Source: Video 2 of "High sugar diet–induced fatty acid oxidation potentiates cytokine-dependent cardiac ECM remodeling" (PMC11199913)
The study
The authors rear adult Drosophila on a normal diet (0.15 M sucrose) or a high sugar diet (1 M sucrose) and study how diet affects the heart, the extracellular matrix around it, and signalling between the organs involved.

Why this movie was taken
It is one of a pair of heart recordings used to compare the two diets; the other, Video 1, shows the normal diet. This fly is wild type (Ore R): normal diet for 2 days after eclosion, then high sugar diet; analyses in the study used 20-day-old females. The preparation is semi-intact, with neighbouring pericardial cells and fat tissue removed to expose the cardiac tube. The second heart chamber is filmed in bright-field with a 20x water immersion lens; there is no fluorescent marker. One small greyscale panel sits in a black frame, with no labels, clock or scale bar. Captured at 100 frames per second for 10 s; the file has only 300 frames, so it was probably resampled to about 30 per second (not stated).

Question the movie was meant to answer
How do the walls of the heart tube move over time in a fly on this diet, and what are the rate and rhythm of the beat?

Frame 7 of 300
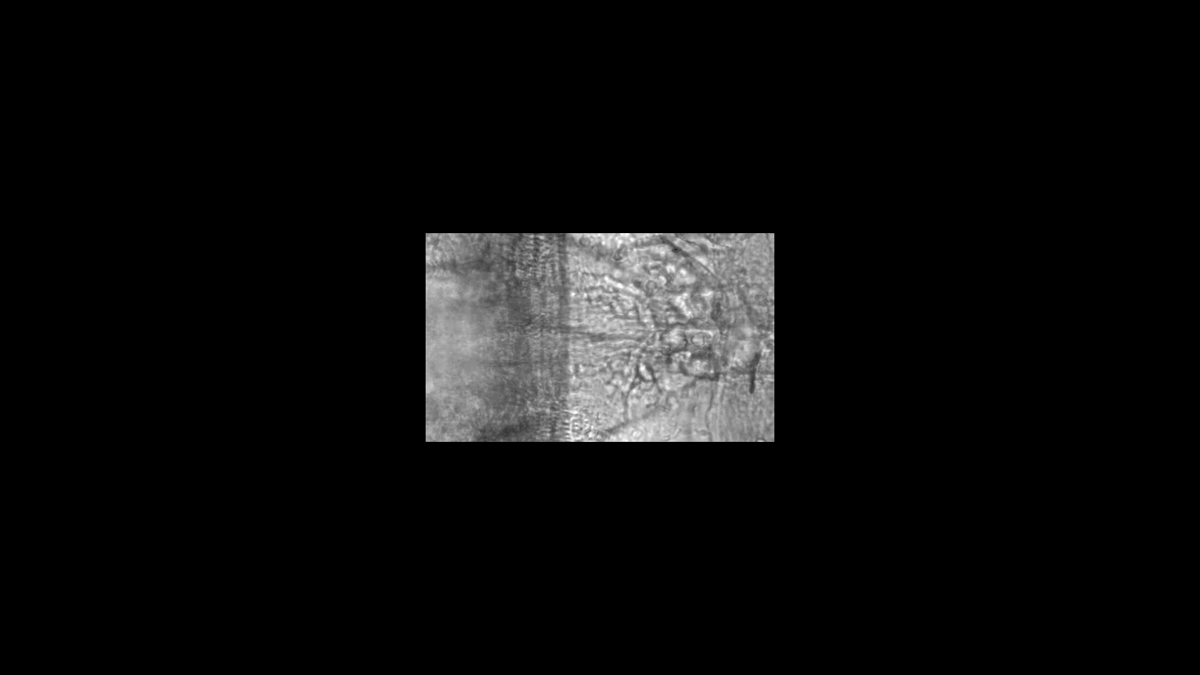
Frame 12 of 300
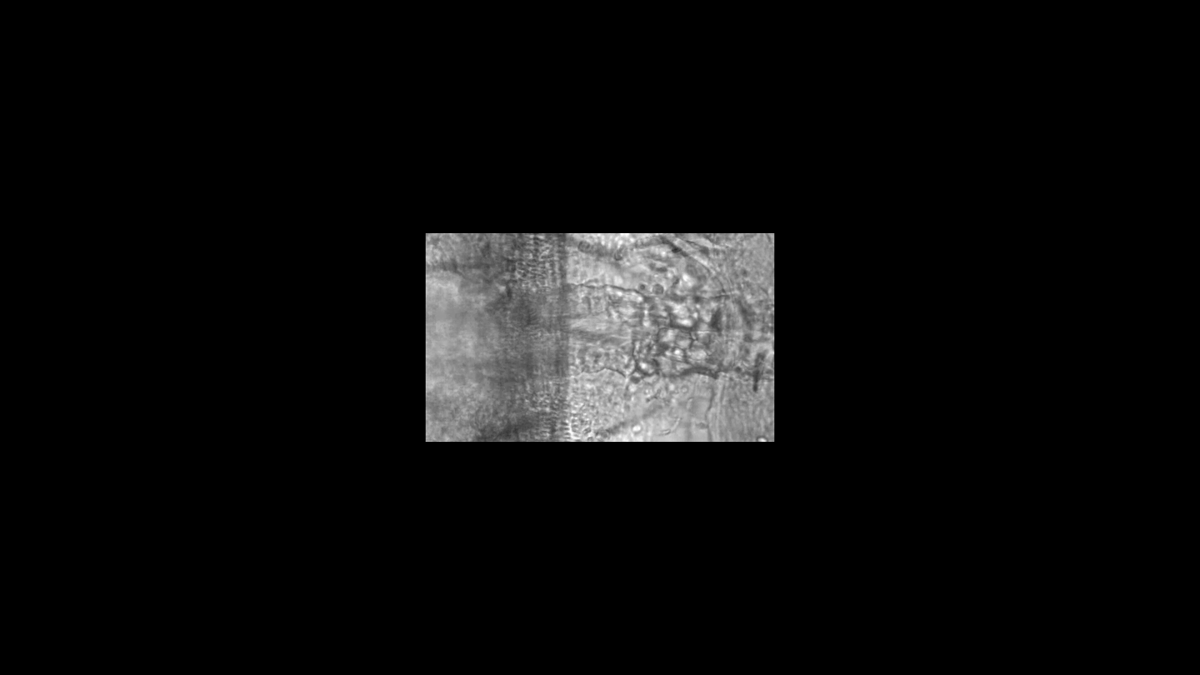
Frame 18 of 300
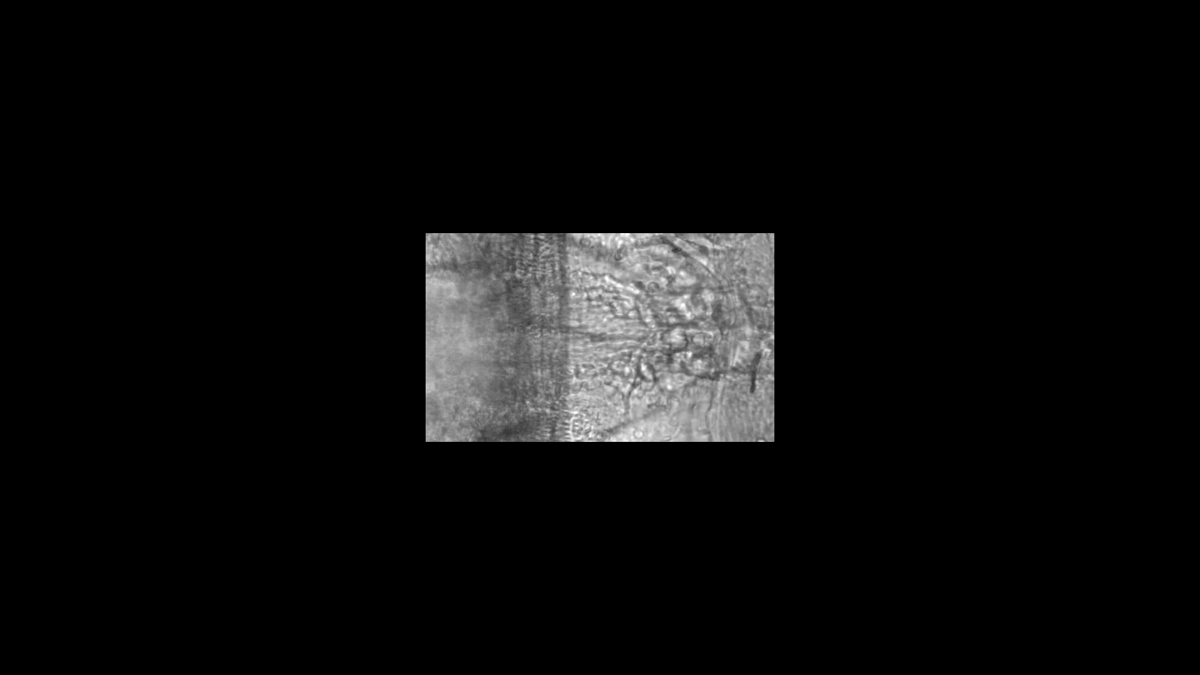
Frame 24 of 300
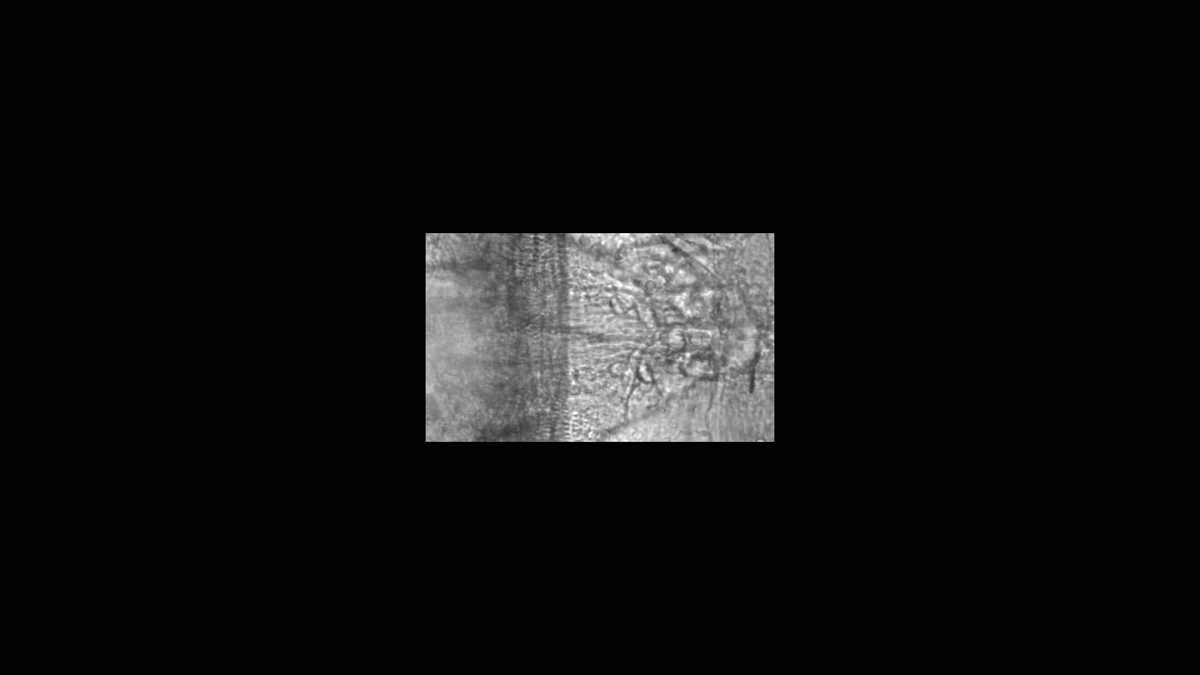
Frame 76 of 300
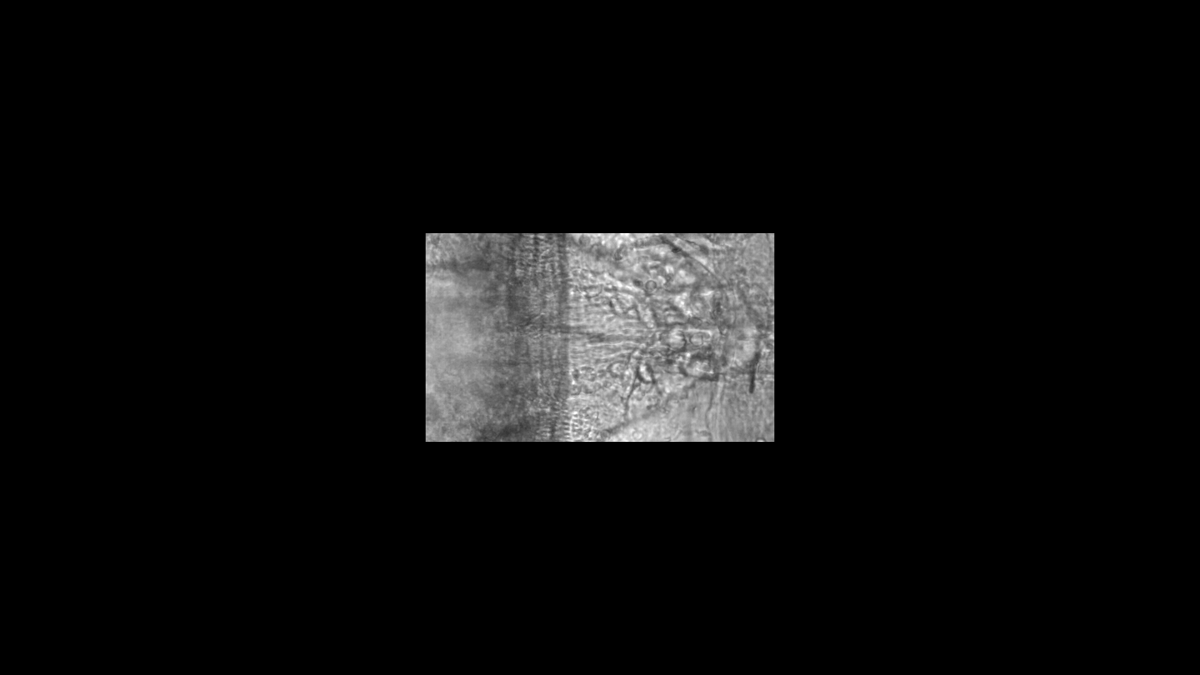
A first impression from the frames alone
Ordinary long systoles may be two fused excitations, with the notched and paired beats as partly separated forms. Full beats stop or nearly stall on the way in (frames 10 to 11; slight reopening at 131), then tighten further. The beat at 220 reopens by over a third near 225 and tightens again. Pair members are brief and end near the level where full beats pause. These forms can be ordered by the delay of a second activation. If so, the hidden abnormality would be present in nearly every beat, including those that look regular, and counting arrhythmia from intervals would underestimate it. The two-step wall motion is seen; double excitation is inference. Slow calcium release or passive yielding could also give a second step.

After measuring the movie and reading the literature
Do long fly heartbeats hide a second beat?
In one sugar-fed fly heart every contraction starts the same way, but most beats then squeeze further and last about 1.7 times longer than the short ones; a second hidden beat could explain this, but so could one long contraction, and no electrical recording tests it.

The claim that ordinary beats are double excitations is untested here. It needs voltage or calcium recordings, which the movies lack, and the best waveform test available did not favour it: over nine ordinary beats two superposed twitches (rms 0.039) fit no better than one stretched twitch (0.039), and a plateau that slowly tightens fits better (0.033) (30).

What is seen in Video 2, one sugar-fed wild-type fly, is as follows. All 14 beats begin with the same closure, to about 2 px above the tightest level (30, 38). All four pair members relax from there. The one notched beat reopens by 28% and tightens again. All nine complete ordinary beats tighten about 2 px more, but only three pause or reverse on the way (7, 128, 272); one slows and five close smoothly (38, 43). Image matching without tracking agrees that pause frames resemble the pair nadir (38).

Duration gives the best support for two events. Pair members last about 5 frames (0.17 s), like beats in all three normal-diet movies; ordinary beats here last 8.8-9.6 and the notch 10.6 (21). The first member of both pairs is short after a normal interval, so filling does not set length. Superposition alone fits the notch, but that is one beat (30).

I ran one missing test: the same count of second narrowing steps in every movie (43). Normal diet gave 0 of 19, 0 of 18 and 2 of 19 beats, one of the two a likely tracking failure (41). High sugar gave 4 of 14, 3 of 17 and 11 of 14. A cruder measure had given 11 of 18 in a normal-diet fly (40), traced to whole-tissue motion. With one fly per movie this is not evidence about diet. Against a simple doublet rule, five of the Video 7 beats with a second step last only 5-7 frames, and fitted delays cluster near 4, 5.4 and 10 frames without an even series.

The mechanism has precedent. In fly potassium-channel mutants action potentials become two-peaked or burst and their peaks match wall movements; old wild-type hearts show triggered potentials too (35). This would be a new case, at most, of that known behaviour.

The source paper shows the pairs and notch in Fig 1H (15) and plots longer systoles on high sugar in Figs S2E and S4E (16, 39), but scores arrhythmia from intervals (12). I found no analysis of beat shape. That intervals undercount abnormal events is possible for this fly and does not hold for Video 4, where 16 of 17 beats have single width. Simultaneous voltage and wall recording would decide it.

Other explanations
1. One prolonged contraction (late repolarisation or long calcium release), about 38%. For: plateau with creep fits ordinary beats best (30); 5 of 9 close without a stop. Against: the reversal at 131 and notch at 220 need a fresh inward push, and it must explain separately why pairs stop at the pause level. It grades into the leading reading, since long plateaus favour afterdepolarisations (general knowledge).
2. Mechanical or regional second step (neighbouring segment, longitudinal muscle, fluid load, yielding), about 12%. For: the late tightening map differs from the first step (correlation 0.78) and is almost the same in paused and smooth beats (0.98) (21). Against: notch re-tightening resembles a first contraction (0.86); passive yielding does not readily make systole 70% longer.
3. Two pacemakers or colliding waves, about 4%. Wave direction was not measured; 33 ms sampling is too coarse.
4. Resampling or tracking artefact, about 1%. Flow-free matching agrees and there are no duplicate frames (38).

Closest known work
Nearest: PMC5459509 (opened, 31, 35). Same: two-peaked or burst action potentials, longer events, and peaks matching wall movements 1:1 in sei and KCNQ mutant fly hearts; triggered potentials also in 4-6-week wild type. Differs: channel mutants or age rather than diet; passages read do not split regular-looking beats into two steps.
PMC3542070 (opened, 32, 36): high sugar gives arrhythmia, and at six weeks fibrillation and asystole; longer systole on HSD reported for p38A mutants. Passages read show no sub-beat motion or voltage.
PMC4087024 (opened, 37): ageing fly hearts; ectopic beats defined as events during or just after relaxation, like the pairs and notch here.
PMC12965717 (not opened; search listing, 28): high-fat-diet arrhythmia through cardiac neurons.
Left as new: in one sugar-fed wild-type fly, short and long systoles share one first contraction and a common pause level.

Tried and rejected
PC1 of pixel intensity saturates at full closure, so it was used only for widths. Integrated flow drifts in V1, V3, V4 and V6, so depths come only from V2 with a fixed reference, which failed in V6 (20). The first model fit (25) had a template running into the next beat; rerun in 30. Main-mode flow speed gave a second inward peak in 11 of 18 ND beats of V3 (40), which would have made the step common on normal diet; that mode mixes in whole-tissue motion, and pure transverse narrowing gave 0 of 18 (41, 43). It still found the visible V2 cases (4 of 14), so the zero is informative, but its tie to PC1 is weakest in V3 (0.68). Rejected: a smooth ordering by delay, and 'hidden abnormality in nearly every beat' as a general rule (V4: 16 of 17 beats have single width).

